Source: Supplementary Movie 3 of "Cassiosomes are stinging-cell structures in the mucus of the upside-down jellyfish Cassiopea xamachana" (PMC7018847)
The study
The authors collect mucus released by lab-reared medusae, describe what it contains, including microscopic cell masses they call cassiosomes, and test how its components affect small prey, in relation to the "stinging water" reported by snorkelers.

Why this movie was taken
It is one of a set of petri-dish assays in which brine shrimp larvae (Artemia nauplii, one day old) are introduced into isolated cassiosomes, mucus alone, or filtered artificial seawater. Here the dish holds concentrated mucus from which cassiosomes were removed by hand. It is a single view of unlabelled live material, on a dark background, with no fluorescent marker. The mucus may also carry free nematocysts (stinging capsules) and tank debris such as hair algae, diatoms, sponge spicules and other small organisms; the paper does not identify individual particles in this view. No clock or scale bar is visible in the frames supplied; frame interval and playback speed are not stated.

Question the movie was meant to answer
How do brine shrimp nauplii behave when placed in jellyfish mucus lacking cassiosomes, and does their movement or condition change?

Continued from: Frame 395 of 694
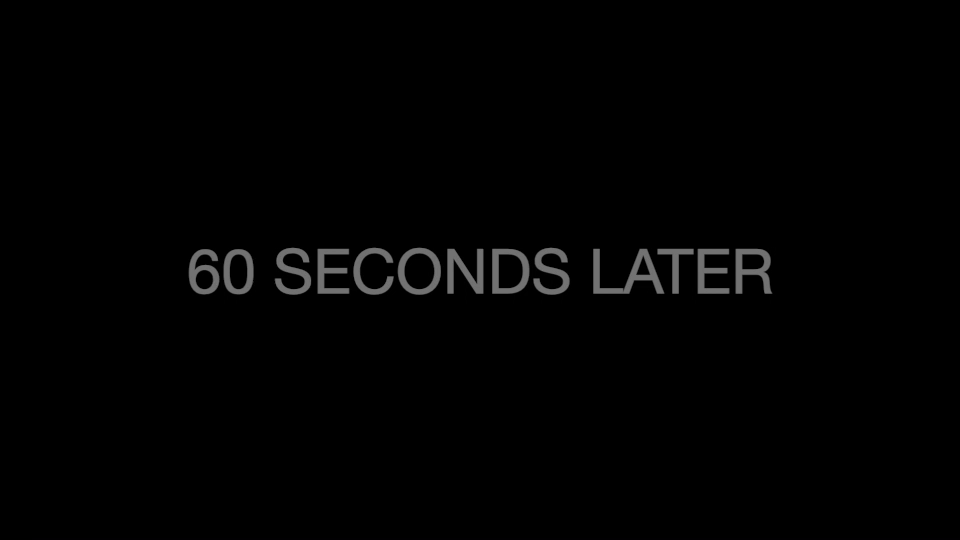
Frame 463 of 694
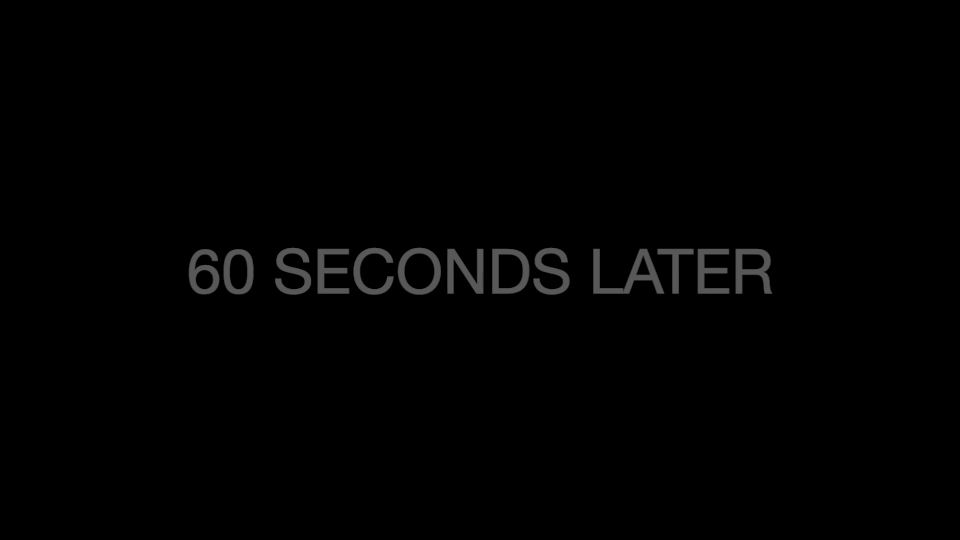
The nauplii and the mucus remain out of view: only the "60 seconds later" title is shown, now fading, so this interval adds no evidence about swimming, restraint or injury. The larvae's last observed state, pivoting with antennae out and making little headway, still stands as the baseline for the next clip. The time this title occupies on screen should not be counted as exposure time; the only stated gap is the 60 seconds it announces.

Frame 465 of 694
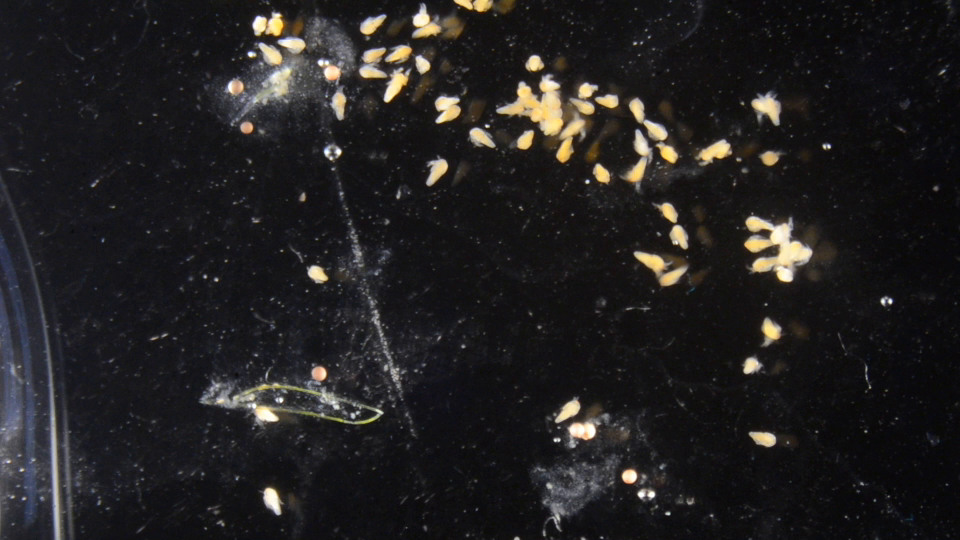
After a further minute in mucus, the nauplii have not dispersed: the cohort still forms an arc around a nearly empty centre, which strengthens the case for mechanical restraint. In the study's seawater dish, larvae are spread across the whole view after the same pause. Larvae that had stopped beating would also stay put. A larva still lies against the algal-like sliver, as expected if the earlier one was snagged, but its identity is lost across the cut. The medium did not stay quite still in the unseen minute: the debris-rich clump's spheres lie about two body lengths from where they were, the sliver has swung round, and the lower clump has barely shifted, so some slow flow or pulling on the gel occurred.

Several larvae now sit in compact knots, tighter than the pairs and trios noted before, including one where bodies converge on a shared centre. Antennal beating may have wound mucus strands around neighbours and drawn them together, or their setose antennae may simply have tangled. No strand is visible, and overlap in depth or an unseen delivery could contribute. Antennae remain extended and bodies look intact, but the new clip has only just opened, so whether the larvae are still beating, weakened or paralysed cannot yet be judged.

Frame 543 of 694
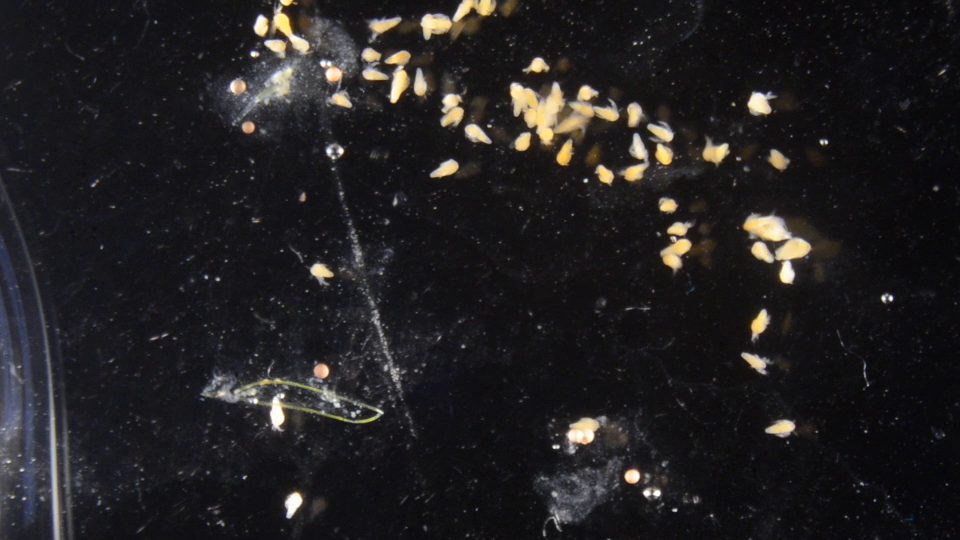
The nauplii are still beating after the extra minute in mucus, so this exposure has not caused widespread paralysis. Nearly every larva keeps changing heading and antennal posture while the grains and clumps stay almost still, which rules out drift as the main cause. Yet most remain within about a body length of their starting places, and the arc and its empty centre persist. Net travel is now only about 0.15 body length in ten frames, half that before the pause and roughly a sixth of that in the study's seawater dish after its own 60-second gap. In the companion dish of isolated cassiosomes most larvae lie motionless by this stage. Activity without dispersal therefore favours mechanical restraint over toxin-induced stopping, although tiring or mild injury could add to the decline.

The larva at the algal-like sliver swings from lying along it to standing across it without leaving, as a tethered animal would. The larva below wanders only about a body length. In the tight knot, bodies pivot and the converging fan opens into a looser group, so part of its compactness was overlap or transient contact. Its members still stay together, probably held by shared mucus or tangled antennae. Subtle weakening cannot be judged without stroke rates.

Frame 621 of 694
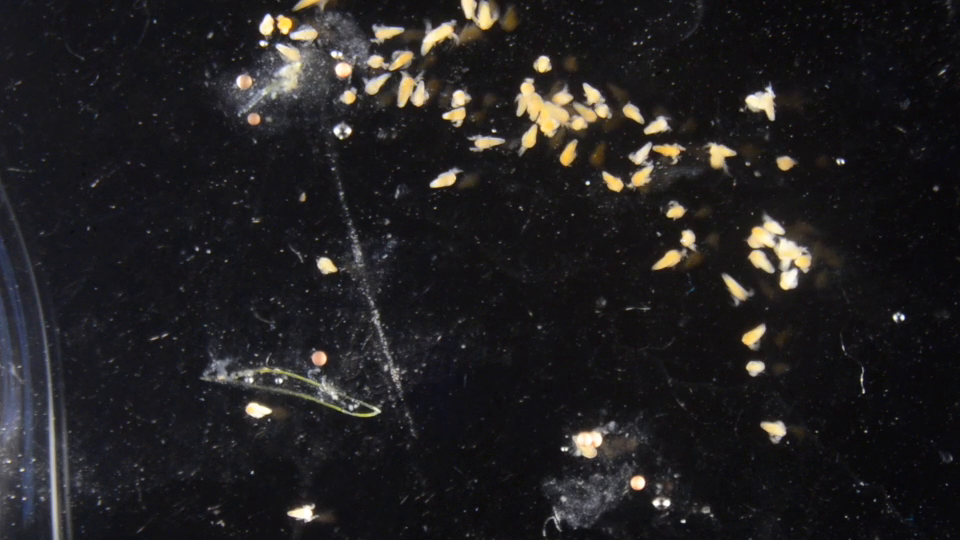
Restraint in the mucus looks partial: one nauplius leaves its trio and travels about one and a half body lengths while nearby grains and spheres barely move, so it is swimming rather than drifting. Its slow progress would suit stretching or yielding strands, or simply viscous drag. Its former neighbours, like most of the cohort, still pivot almost on the spot with antennae out, and the two dense knots stay together though their members rearrange. The larva at the algal-like sliver also works itself outward, from lying across the edge to lying just beside it, while everything around it is still. It remains within about a body length, so any hold on it is loose or has slipped. Activity therefore continues without obvious paralysis, and holding seems uneven from larva to larva.

In the last dozen or so frames a slow current starts. Bubbles and spheres begin to move smoothly, by differing amounts, and are still moving at the end, while the strand and floor grains stay fixed. The departing larva goes on toward the nearer knot, about three body lengths from its start, now probably helped by this flow. The sliver turns with the current and presents a narrower outline. What set the liquid moving is not visible.

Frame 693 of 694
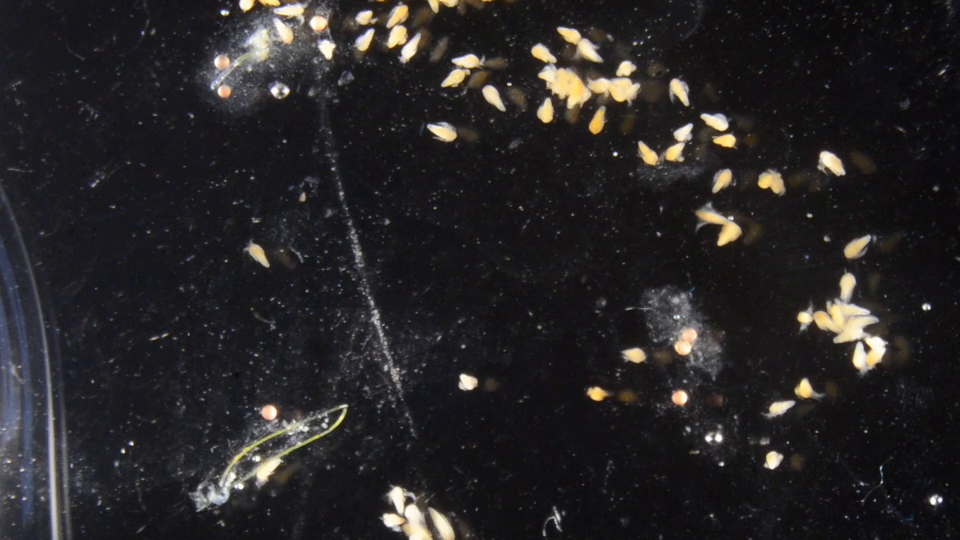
The nauplii are still active as the recording ends, but the slow current now carries many of them along with the mucus. The lower clump turns and drifts inward with its paired spheres, the dense knot across from it shifts outward, and larvae, including another dense knot, enter from the lower edge; the strand and floor grains stay fixed. The movement is fastest in the final third, when the sliver swings, and eases toward the end. It is continuous from frame to frame, so no footage is missing. The cause is unseen: bulk flow from disturbance of the dish or, less likely, collective antennal beating could drive it.

The larva that had left its trio reaches the margin of the outward-moving knot and stays there, still turning with antennae spread, so a knot can gain a member. The carried knot rearranges but stays together, as larvae bound by mucus or tangled antennae would. The algal-like sliver swings while its larva and sphere travel with it, and the larva comes to overlap its edge again. That suits a loose tether, although shared flow could explain this too. Continued bending and turning, with antennae out, still argues against widespread paralysis. Without cassiosomes, this mucus appears to hinder dispersal more than stop movement, but sublethal stinging and later death remain unresolved here.

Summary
*Cassiopea* mucus is a hydrated glycoprotein gel that can bind particles; here it lacks its cassiosomes. Before delivery (frames 73–139) it was still and uneven, with hazy clumps holding debris and pigmented spheres, possibly *Artemia* cysts. A crowded drop of nauplii hung above it by frame 139. Four drops merged, at about frames 183, 209, 235 and 295, and the inflows carried larvae and clumps. The clumps moved and turned largely as units, and partly drew back after the first and third, suggesting cohesive mucus.

Once flow faded (frames 375–391), larvae kept turning with antennae out while the spheres lay nearly still, yet mostly stayed within about a body length. A title then marked a 60-second gap. Afterwards (frames 465–605) the cohort kept its arc and empty centre, some larvae sat in dense knots, and activity continued; one larva left its group. From about frame 609 to the end a slow current of unseen cause carried larvae, knots and clumps together. The likely process is antennal propulsion opposed by patchy mucus drag or tethering.

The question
Largely answered for this short exposure. In mucus without cassiosomes, the nauplii stayed active but dispersed poorly. Median net travel in ten frames was about 0.4 body length between deliveries (frames 263–291), 0.3 after the last one (341–391) and 0.15 after the further 60 seconds (465–609). In the study's separate seawater dish it was about one body length both before and after the pause, and larvae filled the view. In its dish of isolated cassiosomes, most larvae lay motionless after the same pause. Mucus alone therefore seems to subdue and trap nauplii without obvious paralysis or death, which is how the authors' caption describes it. Frame 621 shows that restraint is incomplete. The movie does not show why dispersal was poor: no mucus strand on a larva, free nematocyst or discharge is resolved. The falling travel could mean tighter holding, tiring or mild injury. Each condition is one dish here, frame rates are assumed equal, and there are no stroke rates or later follow-up, so sublethal stinging and delayed death remain open.

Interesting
1. Nauplii form dense knots that rearrange but stay together (frames 465–693), and one lone larva reaches a knot and stays at its margin. In the seawater dish, larvae also crowd together but groups re-form and separate within tens of frames. Beating may wind mucus around neighbours, or setose antennae may tangle; either could aggregate prey. Persistence is clear, the cause uncertain. Compare knotting in seawater, enzyme-digested mucus and an inert gel of equal viscosity, at several larval densities, with mucus stained.

2. Restraint differs between larvae: most pivot in place while one advances about one and a half body lengths before the late current begins (by frame 605). Mucus may be patchy, or larvae may differ in vigour. Moderate confidence in the difference, low in the cause. Track individuals at high speed, relating stroke rate and displacement to stained mucus.

3. Mucus clumps move and rotate with embedded spheres, and spheres displaced by inflow drew partly back (frames 185–207 and 239–257). A larva also stayed at or within about a body length of the algal-like sliver through much of the movie, though its identity is lost at the cut. Mucus may be an elastic network linking prey to debris. Cohesion is fairly likely, elastic recoil plausible. Bead microrheology and step-flow tests, before and after mucolytic treatment, would distinguish recoil from lingering currents.

